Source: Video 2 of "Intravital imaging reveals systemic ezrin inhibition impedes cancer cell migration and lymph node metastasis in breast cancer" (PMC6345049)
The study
The authors measure ezrin, a protein linking the actin cytoskeleton to the plasma membrane, in breast tumours, and test a small-molecule ezrin inhibitor, NSC668394, on mouse mammary carcinoma cells in culture and in mice.

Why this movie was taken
It is the inhibitor-treated part of an in vitro time-lapse assay; Video 1 shows the same cell line in vitro and appears to be the untreated comparison. The cells are GFP-EO771 LMV, a lung-metastatic variant of the mouse EO771 line, seeded sparsely on collagen-coated slides. GFP (green) marks the cancer cells; it does not report ezrin. The dose is not given for the movie, but 2 µM was used in the related assays. Single panel, spinning-disk confocal, 10× objective, 37 °C. The printed clock runs from 00:00:00 to 08:20:03 over 101 frames, so about 5 min apart (the methods state 10 min for 15 h). Scale bar 50 µm.

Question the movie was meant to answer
How do these cells move over several hours in the presence of the ezrin inhibitor?

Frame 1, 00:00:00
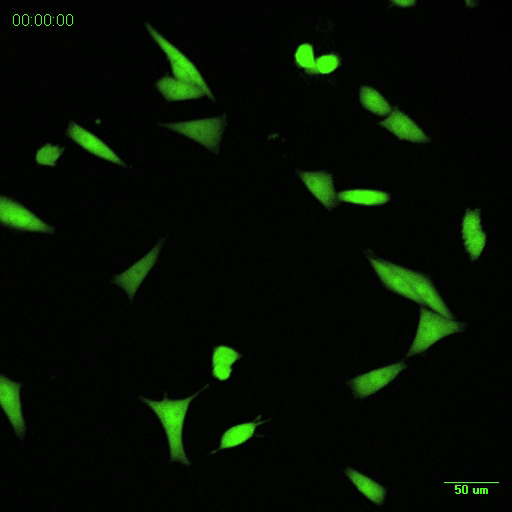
These are metastatic mouse mammary carcinoma cells crawling as individuals on collagen. Such cells normally move by pushing out an actin-driven front, gripping collagen through integrin adhesions, and pulling the rear forward with actomyosin. Ezrin, once phosphorylated at threonine 567, ties cortical actin to the membrane and, in other cells, also influences protrusion and adhesion turnover. NSC668394 blocks that phosphorylation, so the movie asks how well the cells can still polarise, protrude, release their rears and travel.

At the start, most of the roughly two dozen cells are well spread and anchored: many are spindles about 50 µm long, and others are triangular or three-armed, stretched between adhesive corners. Whatever exposure to inhibitor they have had, it has not abolished attachment or elongation. One compact cell bears several thin processes at its ends, which could be new protrusions or retraction fibres. Several cells touch at their tips or flanks, perhaps as recent daughters or chance contacts. A few are rounded and bright, including a close pair; GFP fills the cell, so this probably reflects thickness, and they could be dividing, poorly attached or dying. A single frame shows polarity but not movement, and gives no measure of ezrin activity.

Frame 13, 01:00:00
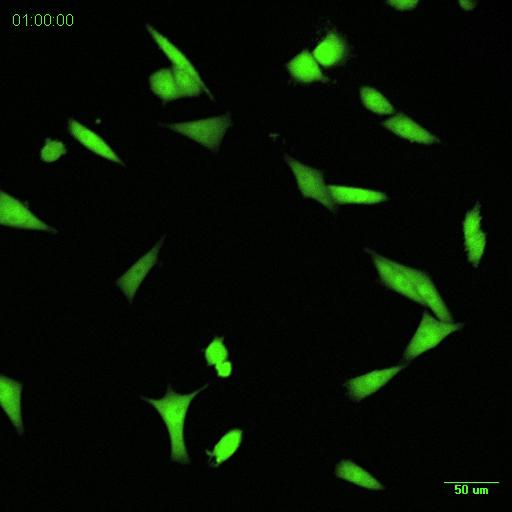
Over this hour the cells mostly remodel their edges while staying anchored. The three-armed cell and many of the spindles keep nearly the same footholds, so protrusion continues but rarely becomes travel, probably because old adhesions hold or opposing fronts cancel out. Without the untreated movie, this cannot be attributed to ezrin inhibition.

A few cells do more. The triangular cell touching a horizontal spindle extends its free tip by roughly 15 µm while keeping contact with its neighbour. The spindle near the lower edge swaps its polarity: its narrow end broadens into a front, its broad end tapers, and the body follows the new front by about 14 µm. The compact cell with thin processes withdraws them from one end within about 30 minutes, keeps remodelling those at the other, and shifts that way by about 15 µm, so the lost ones were probably trailing attachments or abandoned protrusions.

The bright, rounded pair flattens steadily, nearly doubling its footprint over the hour as fringes of thin protrusions spread around both bodies, so both cells can still grip collagen; they are probably daughters, though no division was seen. The bilobed bright cell keeps reshaping around a narrow waist, which could be blebbing, unequal division or early death.

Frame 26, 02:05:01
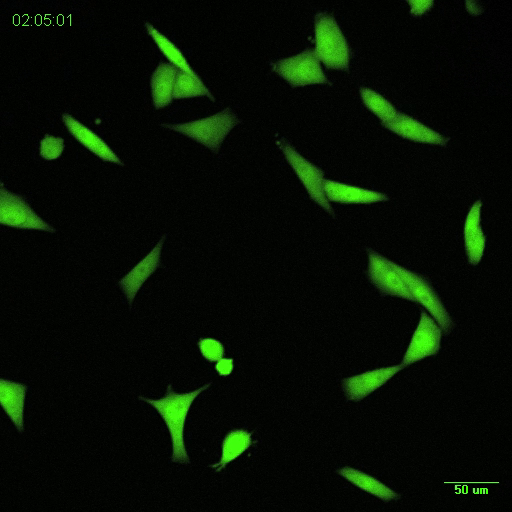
Most cells still reshape around lasting footholds, but a few now show that protrusion, adhesion release and body movement all remain possible in inhibitor. The three-armed cell barely changes. In the chain, the triangular cell keeps its contact with the lower spindle but loses its opposite corner, about 17 µm within roughly 10 minutes after 01:45; such a quick recoil suggests adhesions gave way under actomyosin tension. The spindle near the lower edge reverses: the end that had become its tapered rear advances by about 15 µm and the body follows by about 10 µm, undoing most of the first hour's drift while the recent front narrows. Its polarity is therefore not yet fixed.

The compact cell is just as undecided: processes appear at one end, then the other, then the first again, with little net travel. The shift in my last note therefore did not persist, and its polarity is probably unstable.

The formerly rounded pair finishes spreading into broad, dimmer cells. The bilobed cell now looks like two unequal bodies; the larger has become smoothly round, through mitotic rounding or detachment, and no division is visible.

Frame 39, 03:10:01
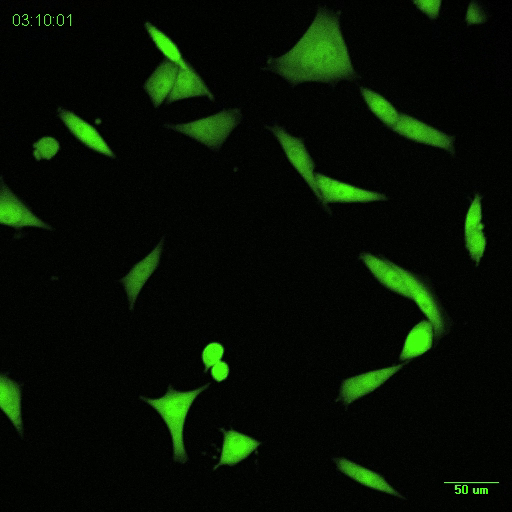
The main event is that two broad, touching cells near the upper edge become what looks like one. Their border fades by about 02:15, the last notch between them fills by 02:40, and a single triangular cell about 75 µm across remains. Their two bright, nucleus-like zones, about 33 µm apart before the border goes, draw together into its middle by 02:40. GFP runs through it without the dark seam still visible between other neighbours, suggesting shared cytoplasm. If these are recent daughters, the likeliest cause is failed abscission, leaving a binucleate cell; fusion or close overlap is also possible. Nothing here ties this to ezrin.

In the chain, the triangular cell withdraws its corners and becomes compact and bright in the last 10–20 minutes, either entering mitosis or losing adhesion. The compact cell does the reverse, flattening into a triangle while still remodelling fine processes. The unequal pair stays rounded and touching, its fate unresolved.

Travel remains slow: the isolated spindle at upper left shifts its body by only about 6 µm, front and rear moving together by 6–9 µm, while the three-armed cell stays put.

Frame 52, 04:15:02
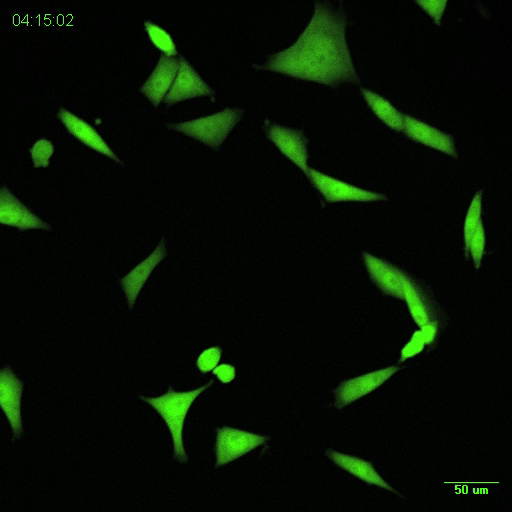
The chain cell that had compacted now appears to divide, so mitotic entry is the better reading than lost adhesion. It becomes a smooth sphere by 03:20, holds that shape until at least 03:40, bulges on one side at 03:45 and is a narrow, lobed body five minutes later. By 04:15 it has two main lobes, one against its upper neighbour and the other tapering toward the lower cell. A rigid round cortex followed by fast, blebby cytokinesis would fit; without a chromosome label, apoptotic blebbing is not fully excluded. If it is mitosis, the inhibitor has not blocked rounding or furrowing here.

The unequal pair loosens its contact but does not spread: the larger body settles into a smooth oval and the smaller keeps pushing out and withdrawing blunt bumps, so its fate stays open. The uppermost spindle abruptly withdraws its lower end by about 15 µm late on and brightens, perhaps another mitotic entry.

The large, apparently merged cell remains single and spreads further. In the central pair, the upper cell draws its body up and its long tail thins to a thread along the lower spindle, but the two stay joined at a neck, so rear release is only partial. Most cells still stay put.

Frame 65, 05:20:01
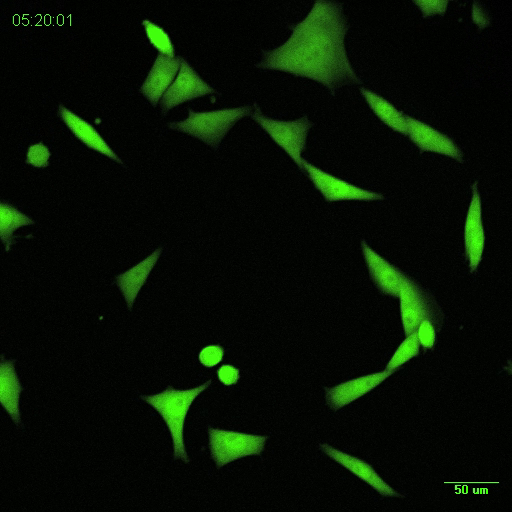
The chain cell's division is now well supported: its two lobes resolve into separate bodies, and the lower one elongates and dims from about 04:35, spreading toward the lower spindle. Its sister stays compact and bright against the upper neighbour, probably because it has less free collagen to grip. Furrowing and at least one daughter's re-adhesion therefore proceed in inhibitor.

The unequal pair parts at about 05:00, and both bodies remain round and bright rather than spreading; weak adhesion or early death is possible. The uppermost spindle stays bright but never rounds, which weakens mitotic entry.

The two slender cells at the right slide closer and their seam, still visible at about 05:00, fades by 05:20, so they look like one spindle; overlap is the simplest explanation, with fusion or failed abscission less likely.

The upper central cell spreads back into a triangle, and it and its neighbour extend tips into contact. A left-edge cell pushes several fine processes from its flank from about 05:00, and its older tip then recoils by about 14 µm between 05:10 and 05:20, as if a new front were replacing an old foothold. Most bodies, including the three-armed cell, hardly travel.

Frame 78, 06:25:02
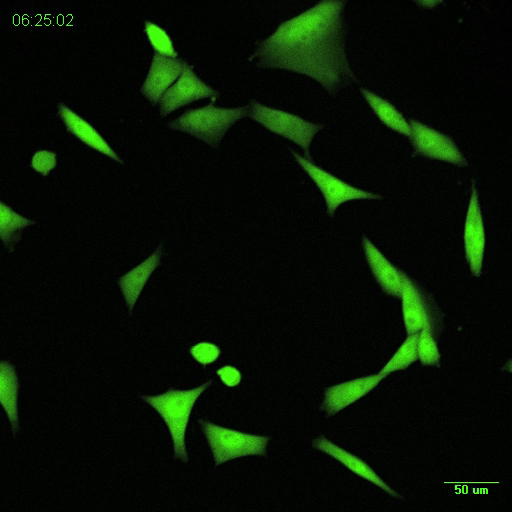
The second daughter of the chain-cell division now re-adheres too. The bright oval body beside its upper neighbour flattens and dims from about 05:40, and by 06:25 it has an angular foot on collagen. This suggests its spreading was delayed, perhaps by crowding, rather than blocked.

In the central pair, the upper cell releases its tail from the lower spindle between 05:20 and 05:30, then rebuilds itself as a longer body, with one tip extending sideways and another reaching back to touch the spindle by about 06:00–06:10. The spindle grows a third arm of about 15 µm from about 06:10, probably a new protrusion, while its other ends hold. Adhesion release and protrusion thus continue, but they mainly change shape.

The rounded unequal pair stays bright; the larger becomes lens-shaped, the smaller briefly knobbly, so spreading remains weak and its fate unclear. The large merged cell thins toward one corner, with no seam returning, which keeps shared cytoplasm plausible but does not exclude overlap. The three-armed cell still does not travel.

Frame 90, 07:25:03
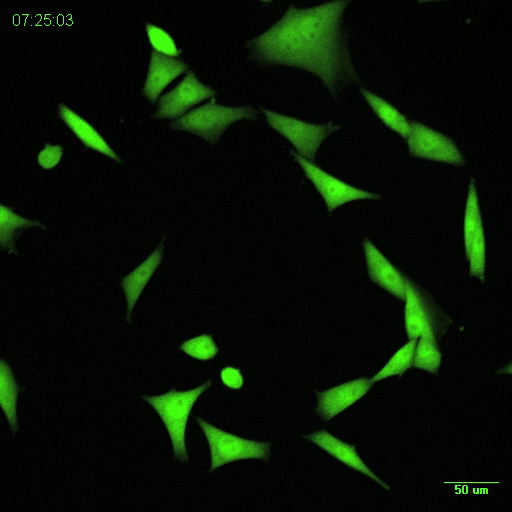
The clearest event is a nearly complete step of crawling. The spindle near the lower edge first pushes its front forward by about 8 µm, then within the last 10-20 minutes draws in its thin tail by about 15 µm and ends shorter and thicker. Rear adhesions probably held until contraction overcame them, so inhibitor-treated cells can still couple protrusion to rear release.

Just ahead of it, a fine process links it to the chain's lower spindle from about 06:55 and is gone by 07:25, a contact that did not stabilise. The upper central cell shifts about 10-15 µm away from its left neighbour, nearly or fully parting from it, while keeping its foot on the spindle below.

The larger cell of the rounded pair becomes angular and slightly dimmer late on, arguing against early death; its smaller partner stays compact. The second chain daughter broadens further. The three-armed cell still holds the same footholds, so travel remains uneven between cells.

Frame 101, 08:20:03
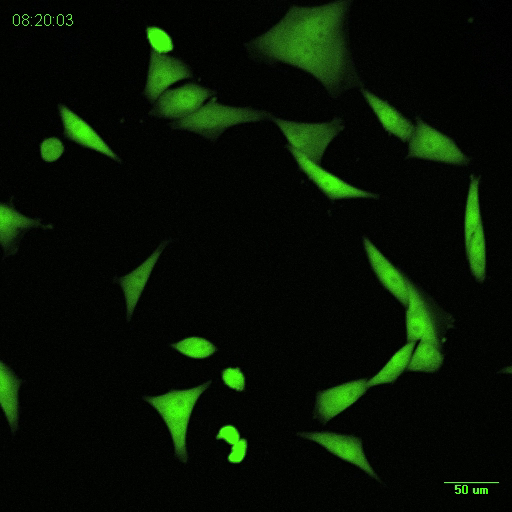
A second cell division unfolds almost completely. The triangular cell beside the three-armed cell thickens by 07:35 and pulls in its corners, and by 07:45 it is a teardrop tethered by one thin process, probably a retraction fibre. It is a smooth sphere from 07:55 to 08:10, buckles at 08:15 and is two lobes of similar size joined at a narrow waist by 08:20. The order and timing fit mitotic rounding followed by cytokinesis, so this cell too can dismantle adhesions, stiffen its cortex and furrow in inhibitor; abscission is not seen.

The lowermost spindle keeps crawling, its front advancing by about 6 µm while its tail thins and shortens and a new corner grows from its flank, so the rear half broadens. The central spindle withdraws its recent third arm, so that protrusion did not last. The smaller cell of the rounded pair reshapes knobbly projections without spreading, consistent with blebbing.

In the right-hand spindle, a short dark seam is visible again, so two overlapping cells now seem likelier than the fusion I considered. The three-armed cell still stays put.

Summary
These mammary carcinoma cells pull against adhesive footholds on collagen, and the balance between front protrusion and rear release decides whether they change shape or travel. Over 8 h 20 min in inhibitor, most reshape more than they move. The three-armed cell keeps nearly the same footholds throughout. The compact cell swaps protruding ends until about 02:05, flattens by 03:10, then divides at the end.

Other cells complete crawling steps. The upper central cell releases its tail at 05:20–05:30. The lowermost spindle drifts one way in the first hour, back in the second, then crawls steadily in the first direction and couples front advance to tail retraction around 07:25. Sudden recoils fit adhesions giving way under actomyosin tension.

Two cells appear to divide. The chain cell is round by 03:20 and lobed by 03:50, and its daughters respread by 05:20 and 06:25. The compact cell is round at 07:55 and two-lobed at 08:20. Two touching cells appear to merge by 02:40, and no seam returns.

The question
Under the inhibitor, the cells move slowly and unevenly. They still protrude, turn over adhesions and retract their rears. Cell bodies shift by a median of about 4 µm per hour and 11 µm per 4 h. Comparing 00:00 with 08:20, the three-armed cell's body shifts by about 7 µm, the isolated upper-left spindle by about 12 µm, the lowermost and lower chain spindles by roughly 35–40 µm, and the upper central cell by about 45 µm, on a wandering path.

In the untreated companion movie, bodies measured the same way shift by a median of about 7 µm per hour and 24 µm per 4 h, and the cells vacate more of their ground over the same time. This fits slower travel in inhibitor, and in human breast cancer cells ezrin knockdown strengthens adhesion to collagen and impairs migration (PMC3624671). It is not proof: there is one field of each, the untreated field is sparser, and the dose and a measure of phosphorylated ezrin are missing here.

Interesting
1. Two broad cells become one large cell by 02:40 and stay so for over 5 h. Two nucleus-like zones draw together as the border goes and lie side by side at the end, as failed abscission or fusion leaving a binucleate cell would predict. Confidence is fairly high that cytoplasm is shared and low for any drug link, although the right-hand spindle's seam, which vanished and returned, warns that overlap can mimic fusion. Test with nuclear and membrane markers, photobleaching across the former border, and counts of binucleate cells with and without drug.

2. Rounding and furrowing proceed in inhibitor, as they do in the untreated movie, although ezrin-family proteins are recruited to the mitotic cortex and help to stiffen it in other cells (PMC7423972). Moesin or radixin may compensate, or inhibition may be incomplete. Confidence is high that division occurs and low on the reason. Test by staining phosphorylated ERM proteins in mitotic cells, ezrin knockout, and cortical stiffness measurements.

3. Neighbours in one dish differ widely in travel. Differences in adhesion strength, contractility or cell-cycle stage could explain this. Confidence is high in the difference and low on its cause. Test by imaging paxillin and a cell-cycle reporter while tracking treated and untreated cells.

